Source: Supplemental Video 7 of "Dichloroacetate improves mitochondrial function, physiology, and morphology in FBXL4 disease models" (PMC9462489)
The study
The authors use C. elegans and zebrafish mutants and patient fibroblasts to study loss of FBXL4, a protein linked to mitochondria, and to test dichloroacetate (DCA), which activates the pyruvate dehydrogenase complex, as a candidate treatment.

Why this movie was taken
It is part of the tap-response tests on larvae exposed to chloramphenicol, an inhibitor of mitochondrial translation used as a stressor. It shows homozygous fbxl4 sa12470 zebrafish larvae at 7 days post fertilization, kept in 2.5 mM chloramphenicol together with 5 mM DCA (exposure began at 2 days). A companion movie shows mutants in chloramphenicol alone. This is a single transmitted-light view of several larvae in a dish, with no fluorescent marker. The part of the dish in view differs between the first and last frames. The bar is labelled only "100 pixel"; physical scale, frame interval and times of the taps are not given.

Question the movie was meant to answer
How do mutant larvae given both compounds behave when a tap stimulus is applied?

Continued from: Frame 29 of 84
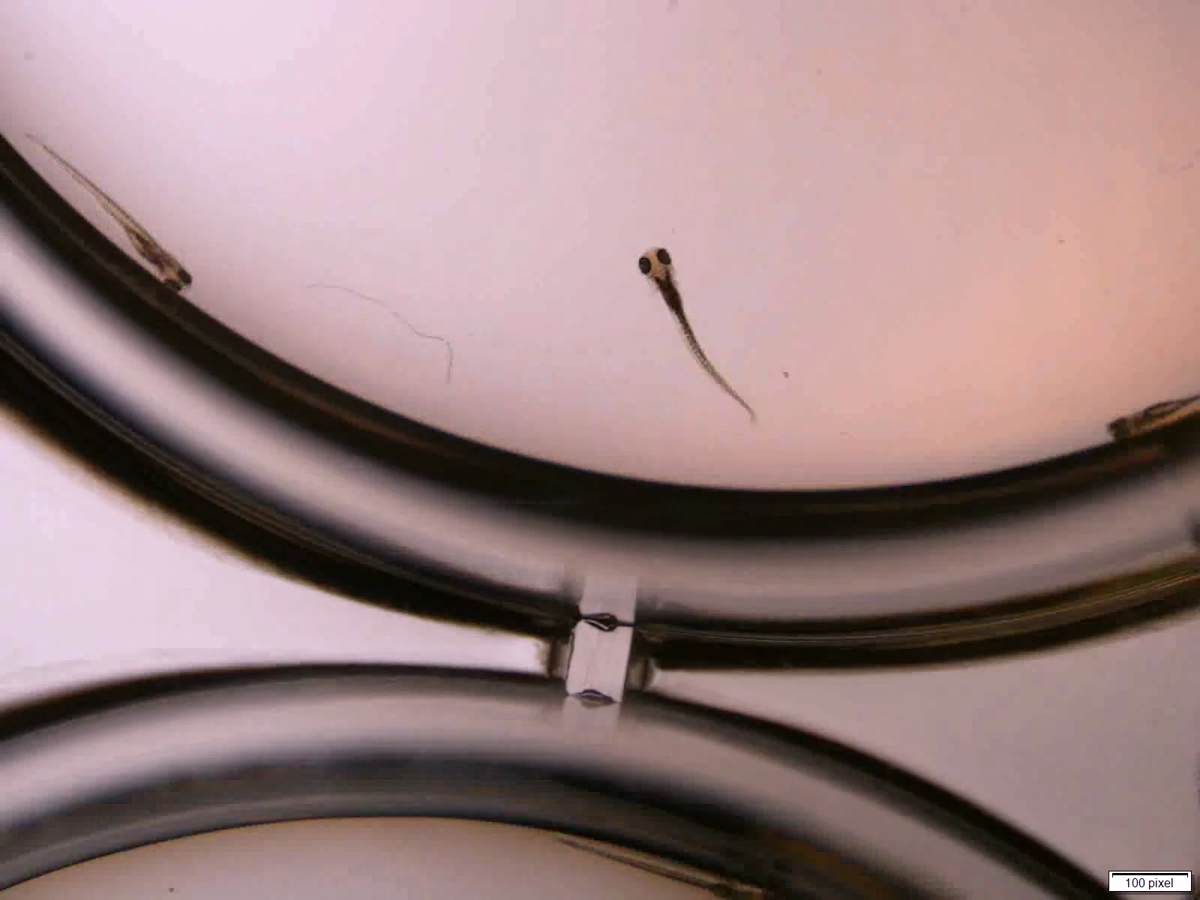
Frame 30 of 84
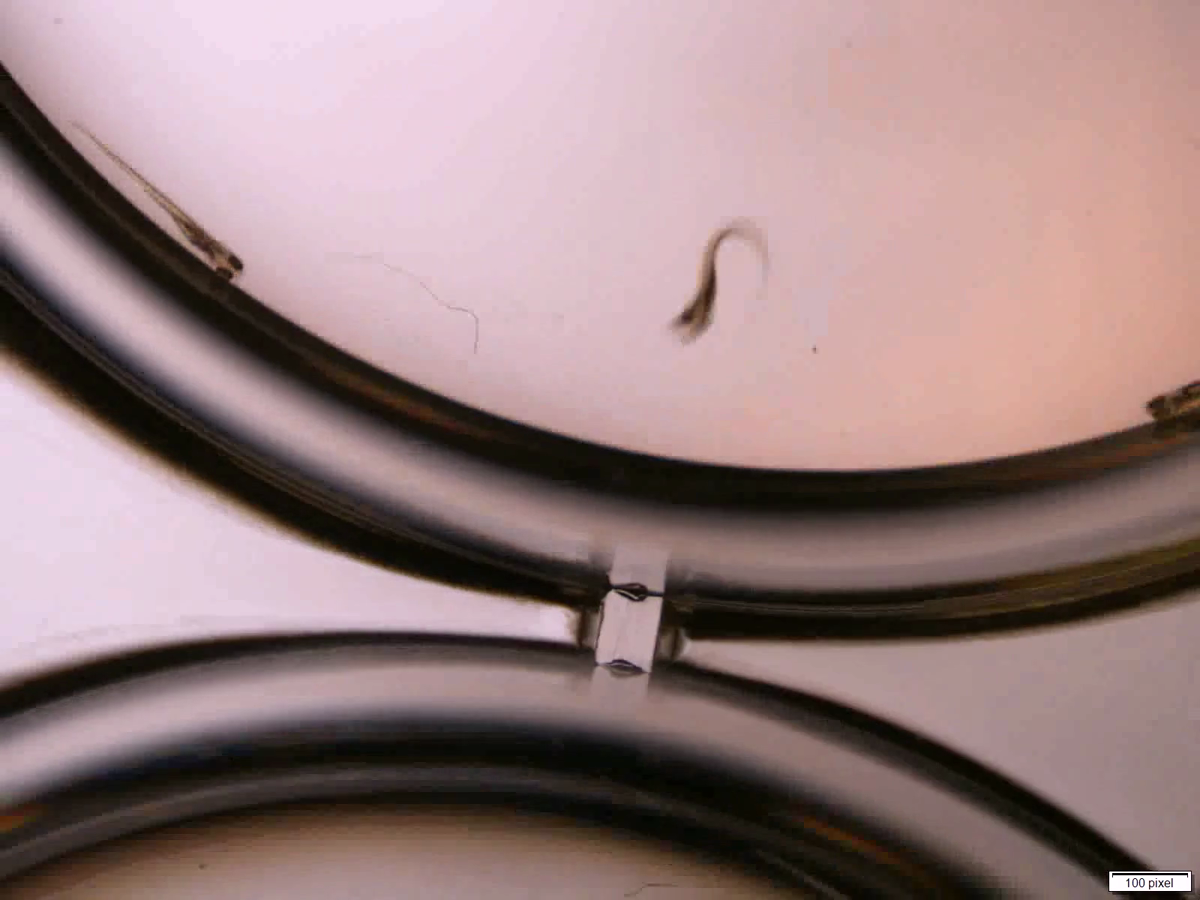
The startle circuit probably fires now, giving the strongest response since frame 11. Within one frame interval the open-water larva swings its head through roughly 130 degrees, from facing open water to facing the wall, while its tail hooks tightly behind it. Its body is smeared by its own speed, while debris and the other larvae stay sharp. Such a tight, fast reversal fits a C-start, with Mauthner or related hindbrain neurons driving near-synchronous contraction of one trunk side, though a large spontaneous turn remains possible. The preceding swimming had not exhausted its muscle.

What looks like a larva along the rim of the neighbouring well has also left its place, beyond the plate's shift. Near-simultaneous movement in two wells favours a shared stimulus such as a tap. One wall-hugging larva advances headfirst by about a tenth of its length, perhaps a weak response or refraction; the other moves nearly with the plate. Siblings still respond unequally, and any DCA benefit remains untested here.

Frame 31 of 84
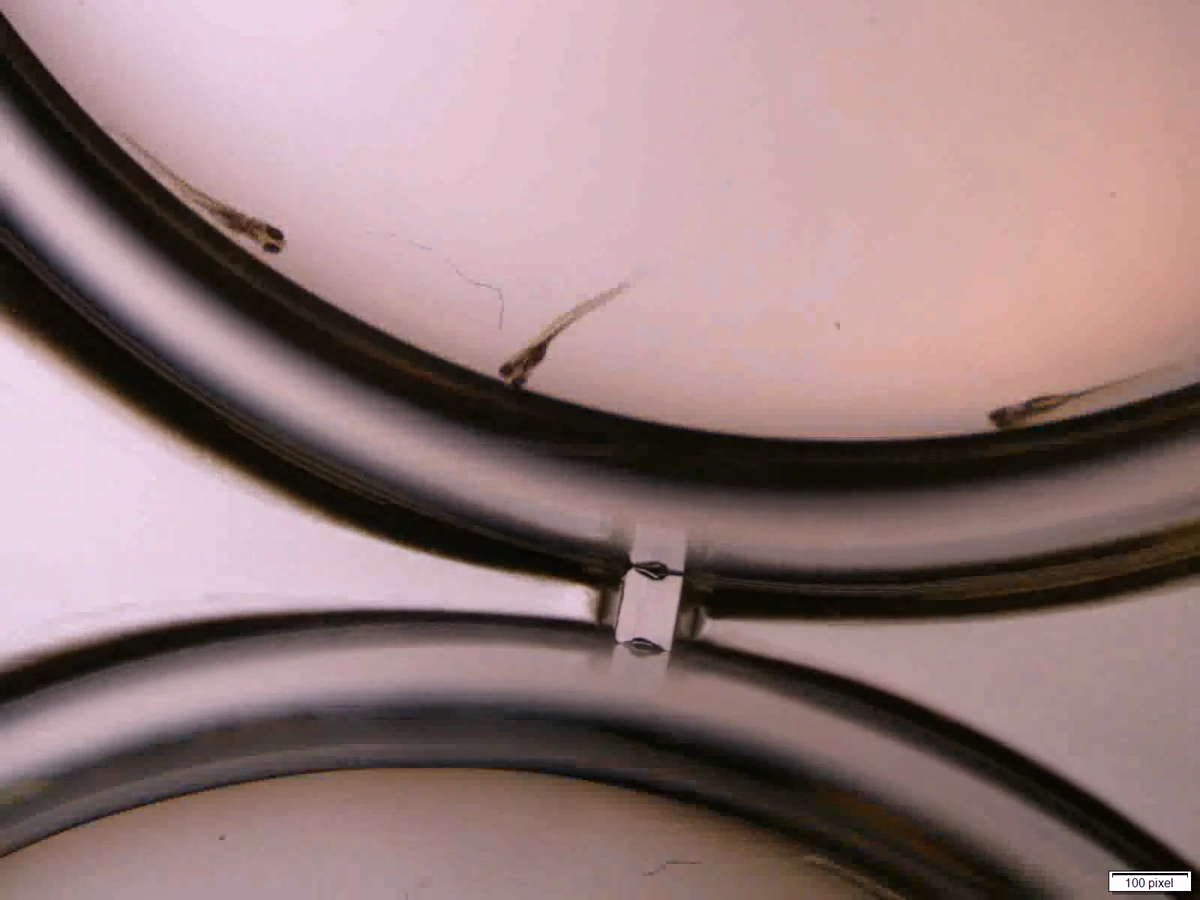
The startle response now carries through into propulsion and reaches the siblings. After its tight turn, the open-water larva covers roughly a body length beyond the debris shift and ends head-first at the wall, nearly straight and with both eyes showing. This fits a C-start followed by swimming, in which spinal circuits alternate left and right trunk contraction, so ATP supply supported both phases.

The larva far along the wall also swims nearly a body length headfirst, and the remaining wall larva turns slightly away from the wall as its tail swings, with little forward gain. The unequal response in frame 30 was therefore partly a matter of timing. Near-synchronous movement strengthens the case for a shared tap, although contact or water stirred by a sibling remains possible. The later start could reflect the slower startle pathways that bypass Mauthner cells, known in other zebrafish larvae, but the frame interval is too coarse to measure latency.

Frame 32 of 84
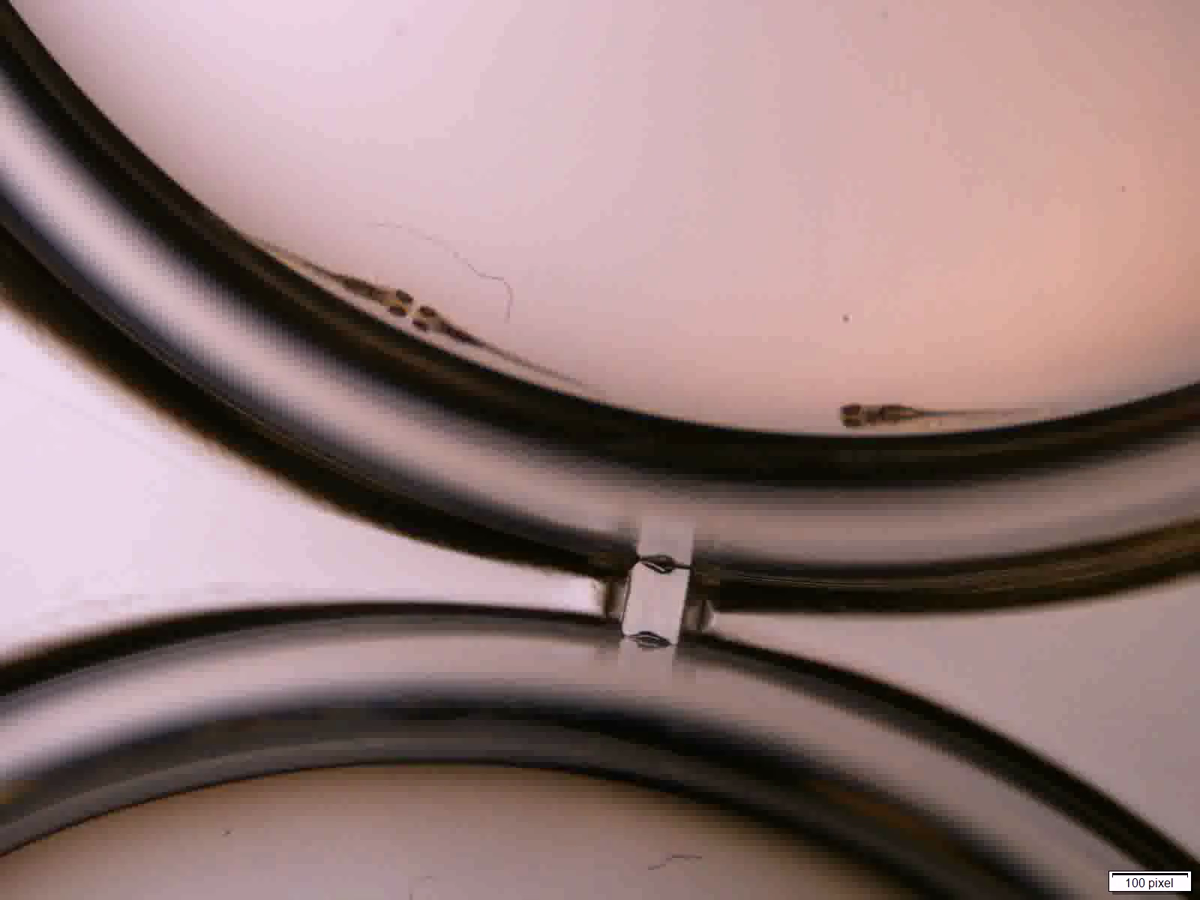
The swim circuits now propel all three visible larvae, so the response has spread to every sibling in view. The wall larva that only swung its tail at frame 31 travels roughly three-quarters of a body length headfirst, well beyond the small dish shift. That swing was therefore probably the start of a bout, and its muscle had ATP for sustained propulsion. The larva farther along the wall advances by a similar distance and now appears to show both eyes, so it has probably rolled upright.

The former open-water larva turns by roughly 60 degrees to lie along the wall, then stops, or is caught, almost nose to nose with its sibling. Touch to the head, through trigeminal neurons, or lateral-line sensing could have redirected it, but the wall may simply have deflected a swimming body. All three trunks are nearly straight, which fits gliding or a moment between beats. Continued swimming does not show whether DCA helped.

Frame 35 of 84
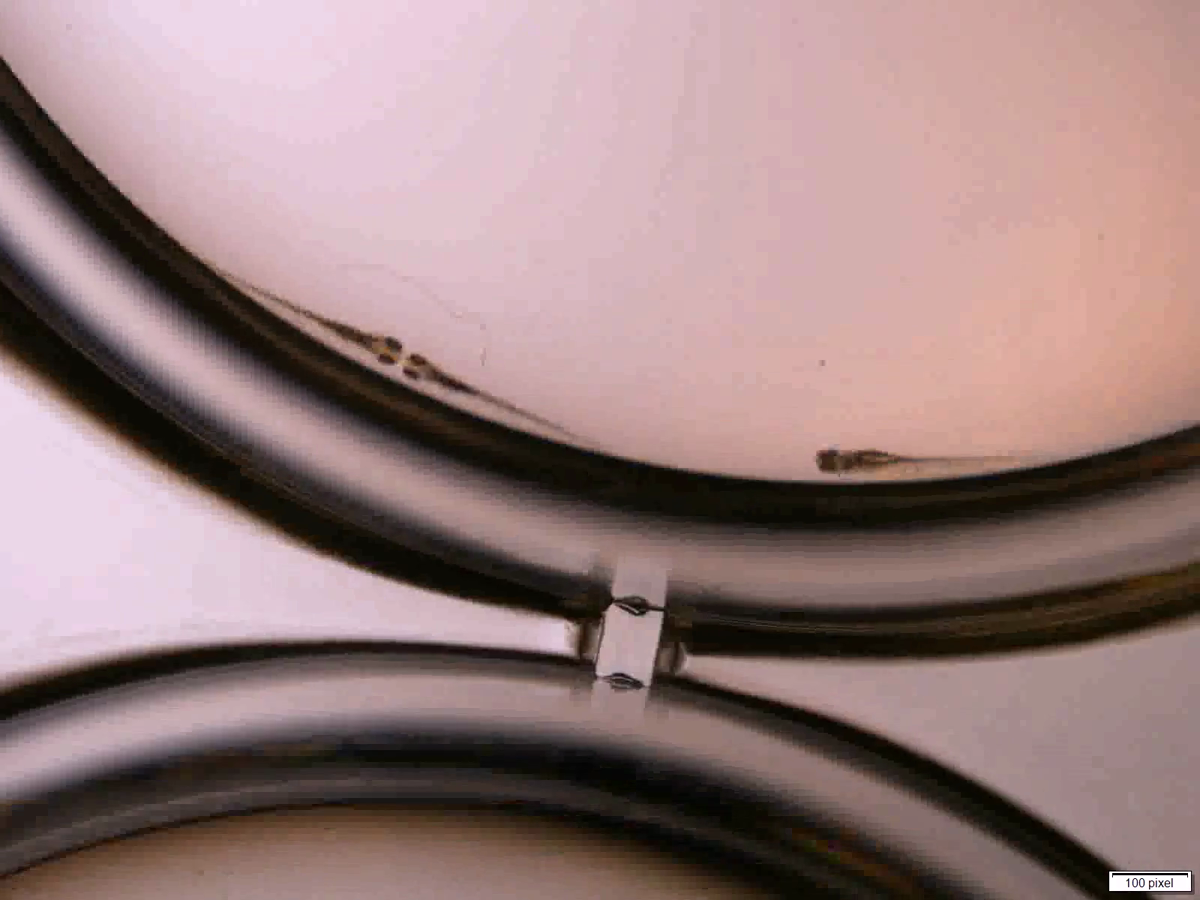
The swim circuits have fallen quiet: the bout that spread through all three larvae had essentially ended at frame 32, since by frame 34 each has shifted by less than a twentieth of a body length beyond the plate, and no trunk bends or tail beats appear by frame 35. The straight bodies at frame 32 were therefore probably at or near rest, not between tail beats. Spinal motor output has probably ceased, as after the first bout. Stopping at nearly the same time fits the end of a shared response better than individual exhaustion, but fatigue is not excluded.

The larva farther along the wall follows the dish almost exactly as it shifts at frames 34 and 35. The nose-to-nose pair slide together along the wall by less than a tenth of a body length beyond the debris shift, one headfirst and the other tail-first. That is more likely shared water movement, refraction or a slight push than two swimming efforts. Both keep their eyes evenly visible, so their upright posture holds at rest.

The shift evokes no startle, perhaps because it is repositioning, below threshold, or met by a refractory or habituated circuit.

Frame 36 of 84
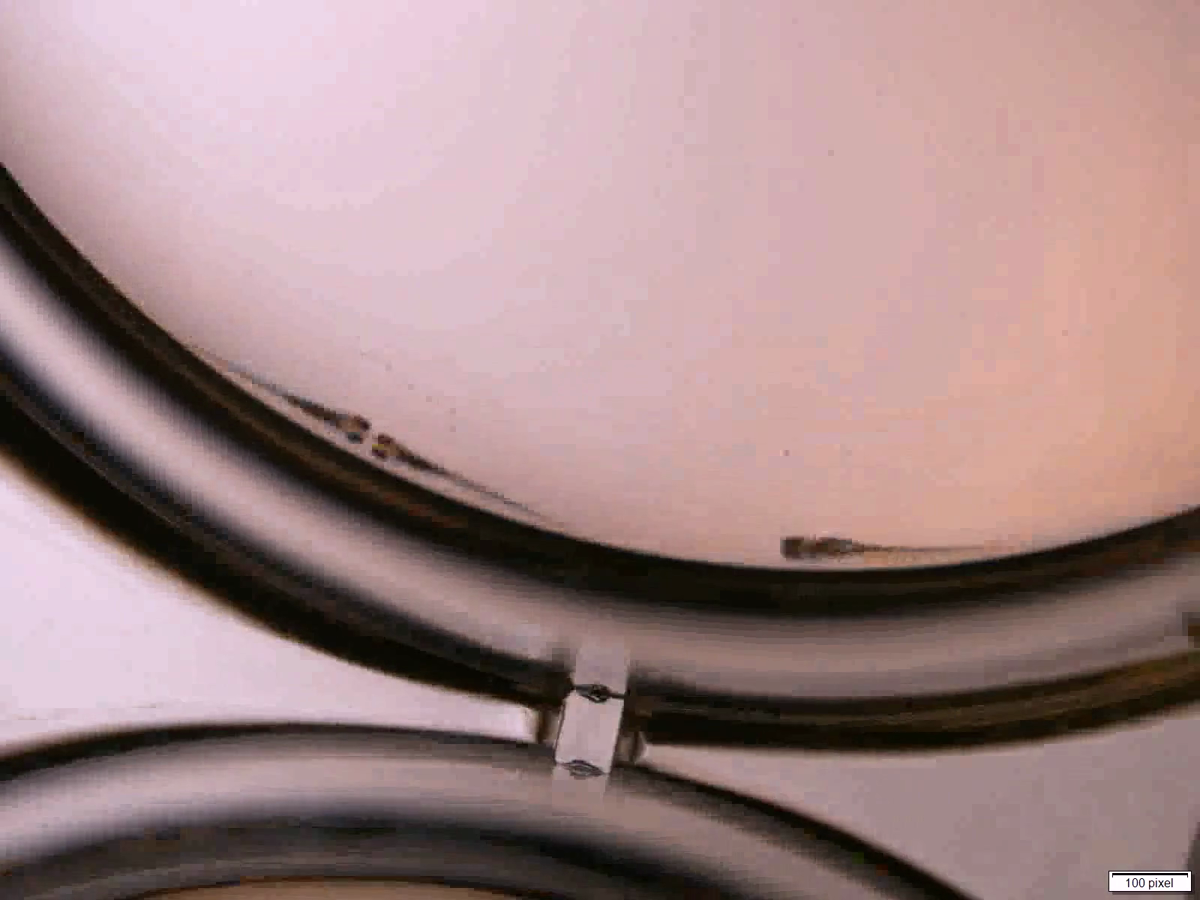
The startle and swim circuits stay silent. The plate moves by nearly half a larval body length, and all three larvae travel with it. The larva farther along the wall matches the plate and nearby debris almost exactly, and the nose-to-nose pair differ by only a few percent of a body length, too little to score as swimming. No trunk bends, the gap between the two heads is unchanged, and the pair still show both eyes, so they hold their posture at rest.

The pair's slide along the wall has not continued, which supports passive displacement at frame 35 rather than weak swimming. A plate translation this large without any response suggests that it is probably repositioning, too smooth to excite inner-ear hair cells above startle threshold. A refractory or habituated Mauthner pathway, or slow ATP recovery after the last bout, would look the same, so this stillness says nothing firm about energy supply or DCA.

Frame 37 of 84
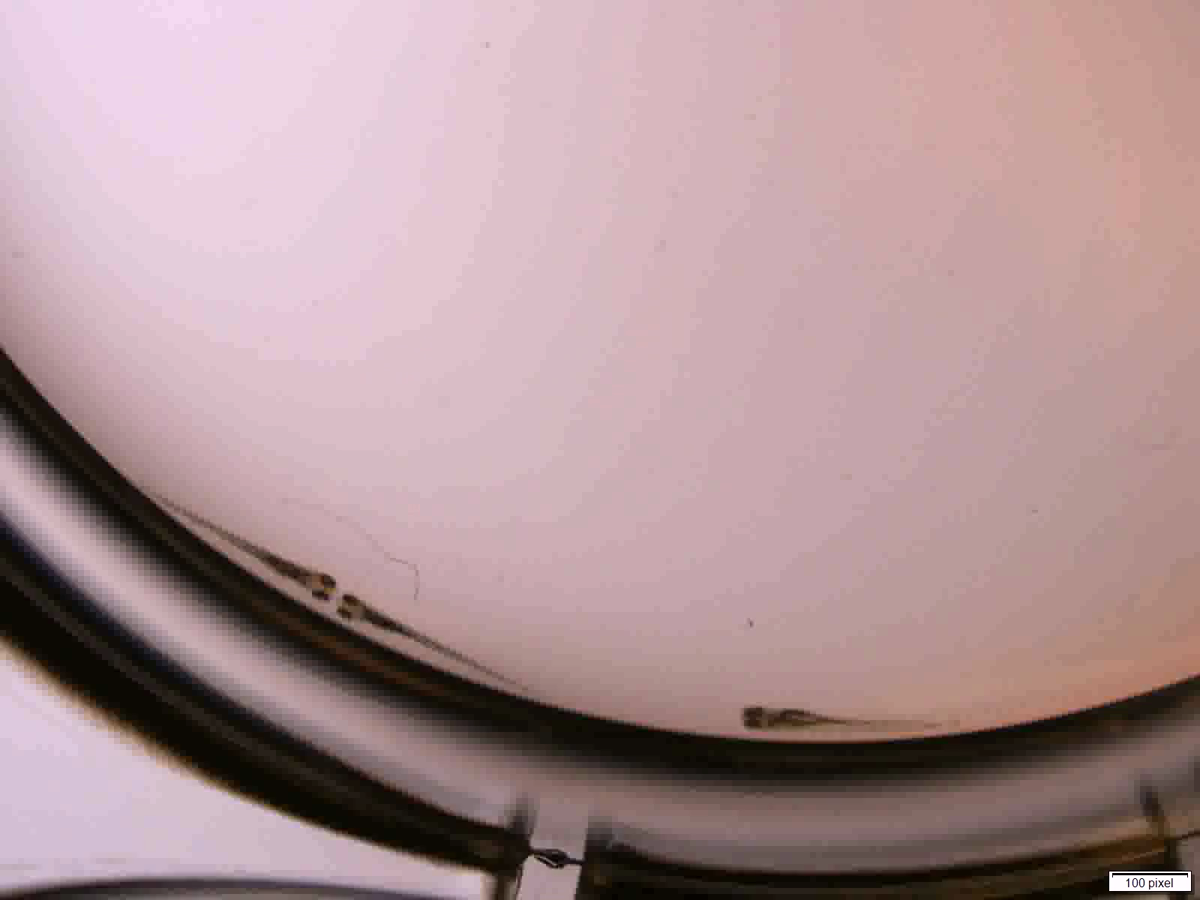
The startle and swim circuits remain silent through the largest plate movement of this quiet spell. The plate travels about four-fifths of a larval body length in one frame interval, and all three larvae are carried with it. The larva farther along the wall keeps its place beside the nearest debris, and the nose-to-nose pair keep the same gap and heading, within a few percent of a body length of the plate's shift. No trunk bends, so there is no sign of motor output reaching the muscle.

The pair still show both eyes, so upright posture holds without swimming, perhaps helped by the wall. The larvae also look sharper, which fits an experimenter recentring and refocusing the view. Smooth transport probably gives inner-ear hair cells too little acceleration to trigger an escape. This silence is therefore weak evidence for fatigue or habituation, and it does not count as a failed tap response.

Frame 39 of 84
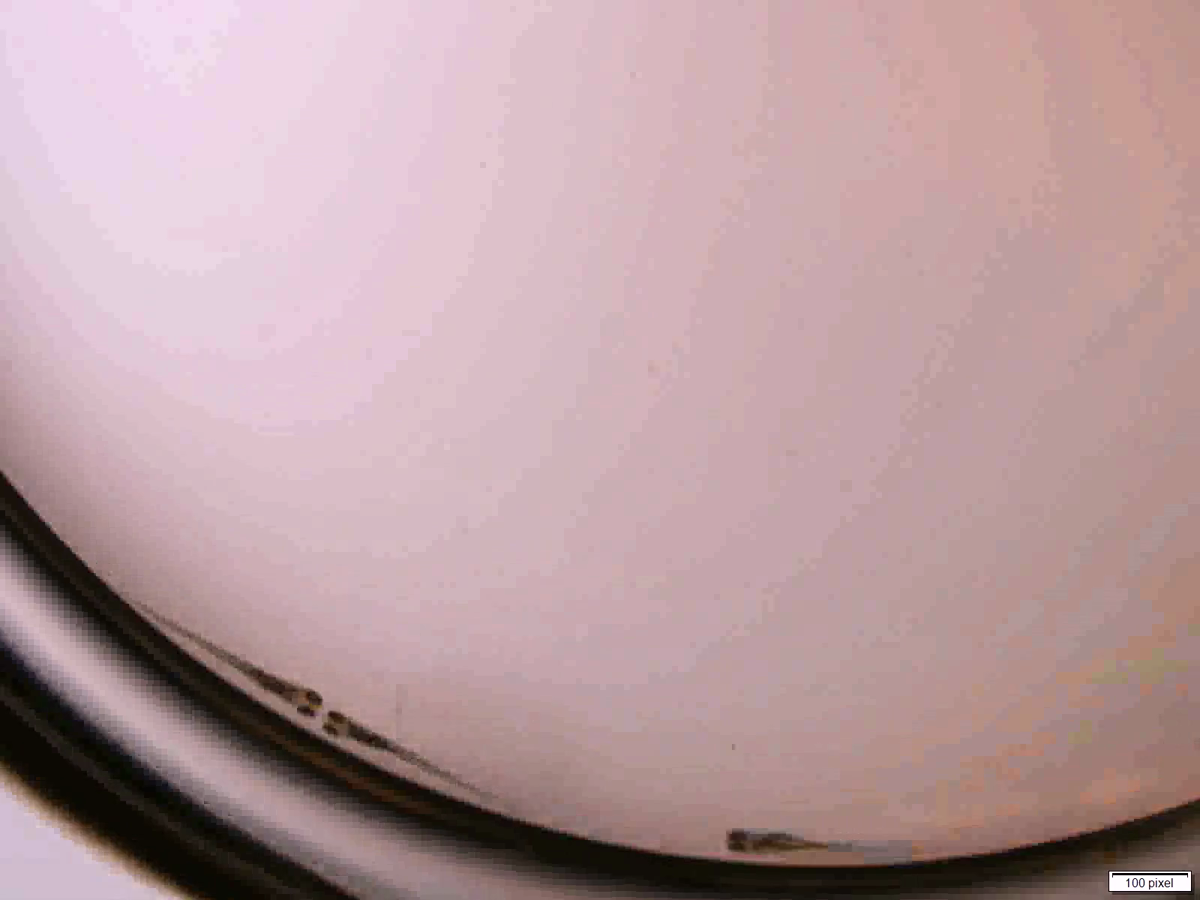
The startle and swim circuits stay silent, so the larvae's quiet spell continues through yet another plate movement of well over half a body length. The larva farther along the wall shifts almost exactly as far as the debris speck beside it. The nose-to-nose pair keep their headings and narrow gap, lagging the debris by only about a twentieth of a body length, which refraction near the wall could explain. All trunks remain straight, so motor neurons are probably not driving the muscle beyond resting tone.

The pair still show both eyes, so their upright posture persists without swimming, perhaps supported by the wall. Neither larva withdraws from the other's head, although they lie almost in contact; touch or lateral-line input is therefore either below threshold at rest or adapted. Because smooth repositioning probably carries no sharp acceleration, this stillness fits ordinary rest between bouts and reveals little about ATP supply, habituation or DCA. A clear tap is needed to test whether the circuit can respond again.

